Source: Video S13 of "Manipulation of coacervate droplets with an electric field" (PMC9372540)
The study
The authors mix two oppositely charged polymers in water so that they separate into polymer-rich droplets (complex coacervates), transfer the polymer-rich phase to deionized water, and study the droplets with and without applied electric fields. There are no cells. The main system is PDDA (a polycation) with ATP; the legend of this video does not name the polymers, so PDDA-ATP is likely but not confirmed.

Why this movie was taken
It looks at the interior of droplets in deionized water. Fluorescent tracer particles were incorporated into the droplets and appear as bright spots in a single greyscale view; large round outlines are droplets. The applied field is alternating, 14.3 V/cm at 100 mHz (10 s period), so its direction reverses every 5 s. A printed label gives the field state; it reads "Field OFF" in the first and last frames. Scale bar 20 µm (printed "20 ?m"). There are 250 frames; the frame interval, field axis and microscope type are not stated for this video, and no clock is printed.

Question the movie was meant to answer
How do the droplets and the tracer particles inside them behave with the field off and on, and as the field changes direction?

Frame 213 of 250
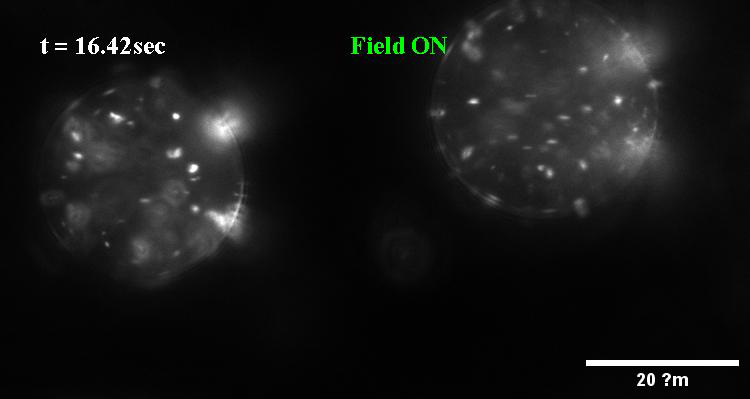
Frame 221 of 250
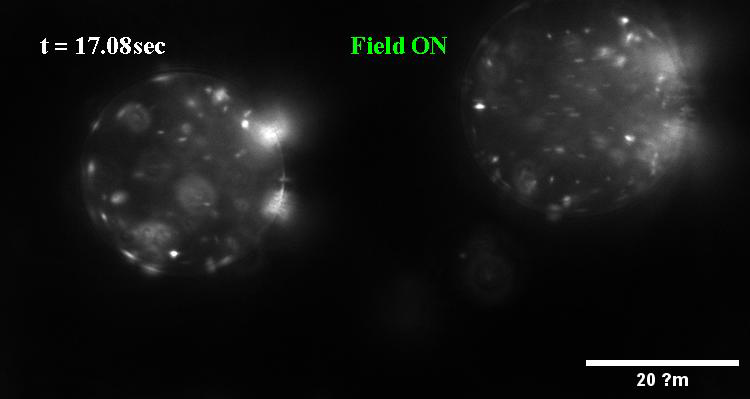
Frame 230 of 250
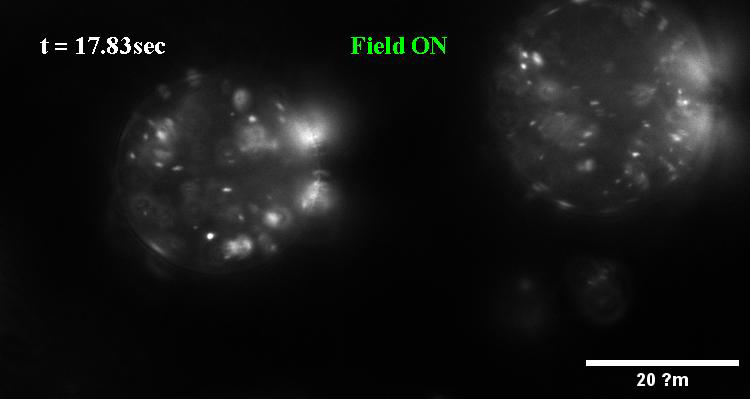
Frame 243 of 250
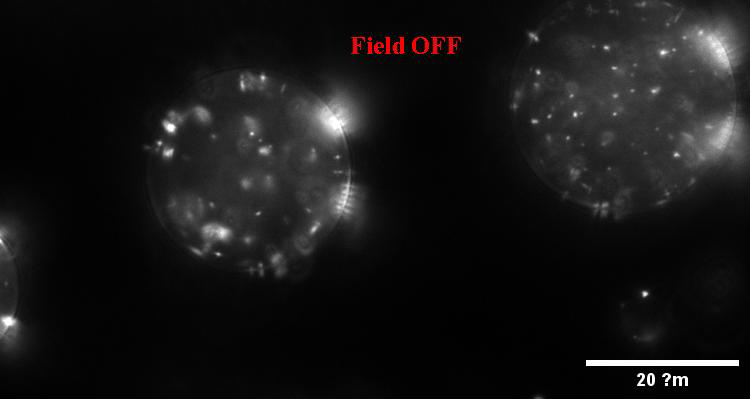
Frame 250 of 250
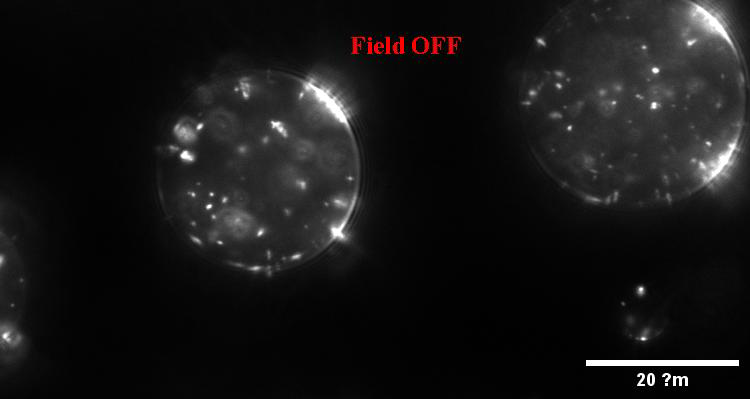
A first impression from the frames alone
Slow reverse circulation and re-expansion of the polar ring with no field applied. Seen: fast drift and streaking stop at switch-off. Core tracers then move toward the last leading pole, the ring's bright edges part (about 7 to 18 µm in the smaller droplet), and both droplets creep on at about 2 µm/s. Established: at this size viscous momentum dies in well under a frame, so inertia cannot drive this. Inference: stored stress is being released, either surface pressure of a compressed interfacial film (Marangoni flow) or elastic recovery of a skin. A residual reverse electrode voltage is the main rival, but it would not simply give continued forward creep. If confirmed, it would make the interface an energy-storing layer and not only a charged boundary.

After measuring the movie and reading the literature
Droplets keep swirling, backwards, after field switch-off
In two of two measurable polymer droplets, at the single switch-off recorded, the liquid inside began circulating in the opposite sense and did so to the end of the clip (under a second), while the bright layer squeezed onto the front spread out and the droplets crept forward; the cause is untested.

These tests could not be run: electrode voltage after switch-off, bead-free droplets, a longer OFF record and any surface-tension measurement. The motion below is seen; its cause is inferred.

In the field, the interior of these bead-loaded droplets turns over, the core running against travel in 12 of 12 stretches of the big droplet and 4 of 4 of the small one, at 33-45 um/s, as the authors state. Bright material collects at the leading pole.

A satellite droplet stops between frames 238 and 239, dating the loss of drive. Within about two frames the cores of both large droplets run forward and their rims rearward, in a two-lobed pattern at about 3-6 um/s; the same tracking of the quiet opening frames gives almost nothing. The bright front opens from about 9 to 18 um in both. Some of that look is focus, but sliding rim beads are not. After a backward jerk of about half a micrometre, both creep forward at 1.7-2.4 um/s. That is 2 of 2 droplets at one switch-off; no other movie opened can test it.

Momentum cannot do this at such scale. A reversed leftover voltage fits poorly, since true reversals flip travel too, yet the satellite's later small backward drift leaves some room for it.

The pattern is that of a force-free droplet driven by a surface sliding front to rear; creep is about half the rim speed, against an ideal two-thirds. The likeliest driver is a compressed surface layer spreading out, about even odds. In support, the big droplet slows early in 4 of 4 strokes, and in the one stroke where a satellite could be followed the drive was not fading. Much speaks against a simple film: the big droplet re-accelerates late in 3 of 4 strokes; the small one speeds up in 1 of 3 tracked; slowing was not shown to follow ring closure; the flow takes 1-4 frames to build and does not fade in the big droplet; core-to-rim ratios are 0.7 and 1.8 rather than 1; the jerk is unexplained. The speeds in Fig. 3 cannot settle it, because the satellite here also departs from that trend. Relaxing ion gradients remain open.

The source paper's text, SI and Fig. 3 report only field-on flow. The nearest result I opened is a review noting that particle belts on drops reopen when the field is removed, and that surfactant stresses oppose field-driven stretching. What is left as new is a brief reverse circulation with forward creep in coacervate droplets, seen once. If the beads form the layer, its meaning for the coacervate interface shrinks.

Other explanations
RELAXING ION OR CHARGE GRADIENTS driving diffusio-osmosis or solutal Marangoni flow (about 25%): gives the same force-free pattern and could suit the delay; no ion measurement exists. Nothing measured here excludes it.
RESIDUAL OR REVERSED ELECTRODE VOLTAGE (about 10%): a reversed field reverses circulation AND travel together; here only circulation is reversed. The satellite stands still for three frames, then its bright bead moves back 8 px by frame 248 and forward 2 px afterwards. It is a bead in a droplet that may have its own flow, so it is an imperfect control, and a backward drift is what a weak reversed field would give. Voltage was not logged.
BULK VISCOELASTIC RECOIL (about 7%): the big droplet's core keeps speed over the clip, unlike a fading recoil; not tested.
CHAMBER FLOW OR STAGE DRIFT (under 5% for circulation, about 15% as a contribution to creep): the satellite does not go along, the opening OFF frames do not drift; flow differing with depth not excluded.
REFOCUSING ONLY (under 3%): focus does sharpen, and contributes to the look of the ring, but rim beads slide along the edge and the core moves the other way at constant fitted radius.
INERTIA (negligible): established low-Reynolds argument; flow is reversed, not persisting.

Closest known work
NEAREST OPENED: PMC7603096 (review of droplet electrohydrodynamics; passages): particle belts on drops open and close on application and removal of the field, and surfactant Marangoni flows oppose field-driven stretching. Same: field-gathered surface layer reopening after the field; surface back-stress. Differs: no interior reverse circulation or forward creep in the passages read; not coacervates. The primary papers it cites were not opened.
PMC9372540 (source, opened): field-on, field-reversing circulation only.
PMC4756681 (PLL/DNA coacervates in a field; passages): vacuole formation stops at once at switch-off, a product's fluorescence fades over minutes; no after-flow in those passages.
PMC5507009 (particles on oil drops; passages): nothing on after-flow under my search words.
Abstracts only: PMC5506933, PMC12294635, PMC13624651.
Left as new: sub-second reverse circulation with forward creep in a coacervate droplet after switch-off, from one event.

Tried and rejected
On-phase PIV in a check failed (search +/-9 px, shorter than the motion) and is replaced by a check (+/-34 px), whose core peaks are clear (0.41-0.75 against 0.05 or less) though some lie within 5 px of the limit. On-phase rim velocities rejected. Circle tracking failed for the small droplet when clipped (about frames 75-97 and after about 180-200) and the big one near frames 77-90, and the big-droplet fit in a check is wrong in frames 233-235; not used. Front-angle trace in the first stroke is saturated and later catches other features. Satellite positions before frame 220 and at frame 250 are too faint or off-focus to use.

